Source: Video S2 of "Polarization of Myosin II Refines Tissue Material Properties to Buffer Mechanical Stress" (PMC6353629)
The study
The authors clamp explanted third-instar Drosophila wing imaginal discs between two elastic PDMS sheets in a custom device, stretch them in culture medium, and test how the epithelium responds to mechanical stress and what Myosin II does in it.

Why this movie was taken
It compares cells depleted of Myosin II with control cells around them in the same tissue under a fixed stretch. The clone expresses RNAi against zipper (Myosin II heavy chain); whether knockdown was persistent or acute is not stated for this movie, probably persistent. Cell outlines are marked by Arm::GFP (Armadillo/β-catenin at cell junctions). Three panels of the same field: left, fluorescence (grey); middle, the computed cell outlines (white); right, cells coloured by aspect ratio, brighter colours meaning more elongated, with the RNAi clone outlined in green. Live confocal imaging; 5 frames, printed clock 0 to 40 min. Not stated: whether 0 min is before or just after stretch is applied, and the scale. The stretch axis is not marked here; it is horizontal in the related figure.

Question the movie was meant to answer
How do the shapes of clone cells and of surrounding control cells compare over time while the tissue is held stretched?

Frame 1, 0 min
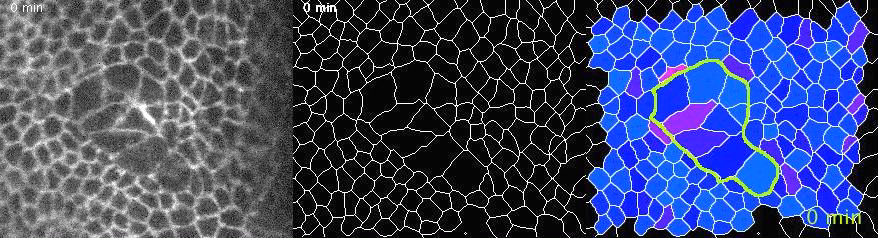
The wing disc pouch is a single-layered epithelium whose cells join apically through adherens junctions, where E-cadherin and Armadillo couple neighbours to a cortical belt of actin and Myosin II. In such epithelia, motor activity tenses the junctions and limits apical spread; under imposed stretch, myosin can also polarise along particular junctions and stiffen the tissue. Depleting its heavy chain, Zipper, in one clone tests whether cells lacking that contractility deform more than neighbours carrying the same load.

The two populations already differ. The nine clone cells have apical areas averaging about three times those of control cells, as expected if weakened cortices yield to the pull of contractile neighbours; in other wing discs, stripping myosin from junctions lowers their tension and enlarges apical areas [PMC10328500]. Failed cytokinesis, which also needs Myosin II, could instead have made them large, and Arm::GFP alone cannot separate these. Junctions persist within the clone, so adhesion is not grossly lost; an intense Armadillo streak there may be a crowded or folded contact.

Size is not elongation, however: mean aspect ratio is about 1.5 in both groups, with one clone cell clearly elongated and one beside it approaching 2. Two thin control cells lie flattened along the clone border. The control cells are not quite isotropic. Their slight long axes more often lie across than along the axis that is the stretch axis in the related figure, so this tissue shows no elongation along it, though one frame cannot establish whether stretch has begun.

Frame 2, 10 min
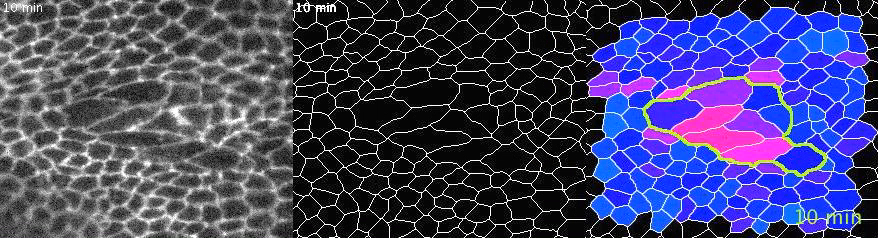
The tissue has now taken up the stretch, and the Zipper-depleted cells reach much higher aspect ratios than the controls. Matching the arrangement of control cells to the previous frame shows the sheet about 39% longer along the stretch axis and 22% narrower across it, so 0 min was before most of the strain arrived. The clone, as a patch, deforms by the same amount as the controls around it, so this step gives no sign that it yields as a softer inclusion.

The difference lies in how cells accommodate that strain. Clone cells rise from a mean aspect ratio of about 1.5 to 2.5, a shape change that accounts for all of the patch's strain. Control cells go only from about 1.45 to 1.65, but their long axes swing from across the stretch axis to along it, so they change more than aspect ratio suggests; shape accounts for roughly three quarters of their strain. Small neighbour exchanges probably supply the rest, as rearrangement and cell shape share tissue shear in the pupal wing [PMC4574473], and Myosin II may be needed for them. With nine clone cells this is suggestive only.

Starting shape also matters. The most drawn-out clone cells mostly began elongated or leaning along the axis, whereas the clone cell at one tip began across it and so still looks only modestly elongated after as large a change. Arm::GFP outlines remain continuous, so junctions hold. Ten-minute sampling cannot separate instant stretch from later creep.

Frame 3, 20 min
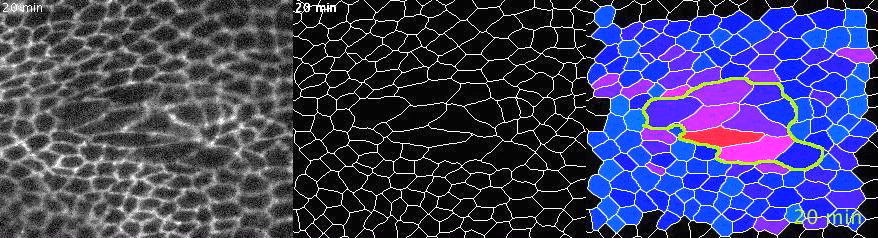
The tissue holds its stretched shape, and the difference between Zipper-depleted and control cells persists. Control cells keep their spacing to within about 1% and the same mean shape as ten minutes earlier, and the clone's mean aspect ratio is also unchanged at about 2.5. The response so far is a large early deformation followed by a plateau in both populations. The held strain is therefore not visibly redistributing between clone and surroundings over this interval.

Within the clone, one slender cell is now the most elongated in the field, at an aspect ratio near 4.2 against 3.7 before. It is the same cell that was already slender in the previous frame, so the change is a modest further lengthening rather than a new outline. The central cell appears to shorten, but this is not secure: its tapering end, still visible in Arm::GFP, is traced here as a small separate control-scored cell notching the clone border, which is unlikely to be an intruder. A clone cell on the upper flank lengthens moderately. Some flattened controls persist above the clone and rounder ones beyond one tip, but controls beside the clone and those in line with it differ too little on average to show uneven load transmission.

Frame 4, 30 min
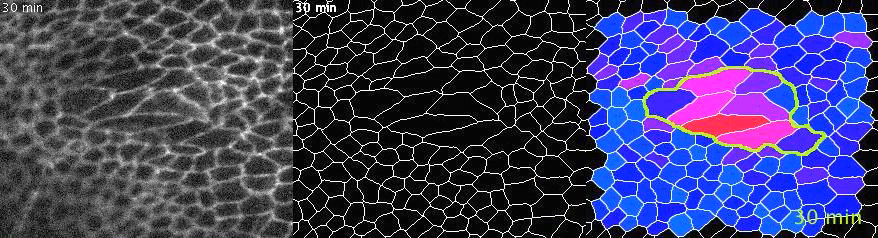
The Zipper-depleted cells begin to lengthen again under the held stretch, while the control population stays near its plateau or eases very slightly. Mean clone aspect ratio rises from about 2.5 to 2.75, and the two populations drift a little further apart. The upper clone cell gains most securely, from about 2.5 to 3.1, with smaller gains in its neighbour on that flank and in one central cell. The other central cell also reads longer, but mainly because its tapering end is included in its outline again; it is no longer than at 10 min. Control cells keep their spacing to within about 1%.

This fits slow creep: without enough myosin to tense and brace the cortex, junctions probably keep yielding as actin turns over. One interval and drifting focus make that modest evidence.

The slender cell remains the most elongated, clearly outlined by Arm::GFP and nearly unchanged in aspect ratio. The small control-scored cell in the border notch is no longer traced; a segmentation change is likelier than extrusion. The clone's end cells still show low aspect ratios, and flattened controls just below one end relax slightly.

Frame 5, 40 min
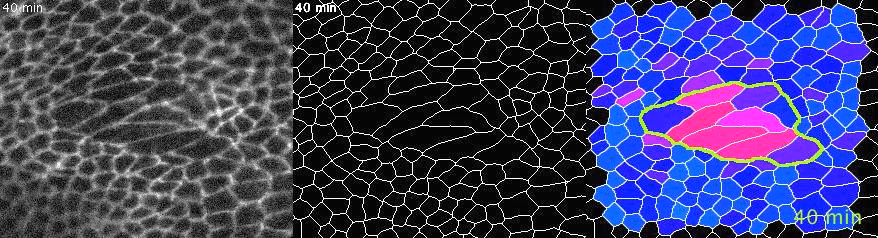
The stretched tissue ends with the contrast slightly wider: Zipper-depleted cells keep lengthening while controls ease back. Mean clone aspect ratio reaches about 2.9, a gain similar to the previous interval, whereas control cells followed since 10 min have lost about 4% of theirs. Intact actomyosin probably lets controls recover part of their shape under sustained load, perhaps by pulling junctions taut or exchanging neighbours, while weak cortices still yield. The clone patch keeps nearly the same length, so its cells gain aspect ratio chiefly by thinning. Cells of both populations now lie slightly oblique to the stretch axis.

Within the clone, elongation looks more evenly shared. The slender cell is no longer an extreme outlier, but the cell below it and the upper and central cells above it have lengthened. One tip cell, which was nearly round before the stretch, and its rounder neighbour elongate a little further. The slender cell's lower value may be partly due to tracing, as the Arm::GFP boundaries are in sharper focus here.

Armadillo outlines remain continuous, so adhesion survives the load. Without releasing the stretch, the movie cannot tell elastic from permanent deformation, and large initial cell size remains a possible contributor.

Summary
The wing disc epithelium carries imposed stretch through Armadillo-containing junctions linked to contractile actomyosin belts. In this clone, zipper RNAi presumably weakens that cortex while leaving adhesion grossly intact. At 0 min the nine clone cells already have apical areas about three times those of controls, but mean aspect ratios are similar, near 1.5, and control cells lie slightly across the coming stretch axis. By 10 min the tissue is about 39% longer along one axis and 22% narrower across it, and the clone as a patch deforms by the same amount. Clone cells reach a mean aspect ratio of 2.5 and controls 1.65, so the contrast reflects how cells accommodate a shared strain, plus a difference in starting orientation. Between 10 and 20 min both populations plateau. From 20 to 40 min clone cells lengthen slowly to about 2.9, while controls followed since 10 min ease back by about 4%, which suggests slow cortical creep against slight recovery. Continuous outlines show that junctions survive the load. Myosin II probably limits shape change by bracing the cortex and perhaps by driving small rearrangements, but the movie measures shape, not tension or stiffness.

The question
Under sustained stretch, most Zipper-depleted cells become more elongated than surrounding controls and remain so. The movie answers the shape comparison clearly for this one clone: 0 min shows little difference in aspect ratio, 10 min shows the divergence, and 20 to 40 min show it persisting and widening slightly. Aspect ratio overstates the early contrast, because controls first had to swing from lying across the axis to lying along it; measured along the stretch axis, clone cells change shape about 1.5 times as much as controls on a logarithmic scale. One tip cell keeps a low aspect ratio mainly because it began elongated across the axis. The late changes are small, from nine cells, with focus drift and some retraced boundaries. The movie does not show whether contractility alone is responsible, since cell size also differs, or whether the deformation is reversible.

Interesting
First, clone cells are unusually large before the common elongation appears. Relaxed cortices or failed cytokinesis could explain this; elsewhere, reduced junctional myosin and tension go with larger apical areas [PMC10328500]. The size difference is certain, its cause is not. Nuclear counts, DNA content and acute knockdown would separate them, as would comparing stretch in equally large cells with normal myosin.

Second, clone and controls take the same tissue strain at first, yet control cell shapes account for only about three quarters of it. Neighbour exchange could supply the rest, and clone cells may lack it without Myosin II. I am sure of the shared strain and less sure of the shortfall, which depends on traced outlines. There is no clear sign that the clone shields or overloads its neighbours. Imaging every minute or faster through the stretch, with junction tracking, would test it.

Third, intense Armadillo inside the clone at 0 and 10 min adjoins a clone cell whose traced area roughly doubles in that interval, so it might be folded membrane opening under stretch. Another bright patch lies among controls near the clone border at 40 min and could instead mark junction reinforcement. I have low confidence, because focus changes. Z-stacks with E-cadherin and vinculin would distinguish these.

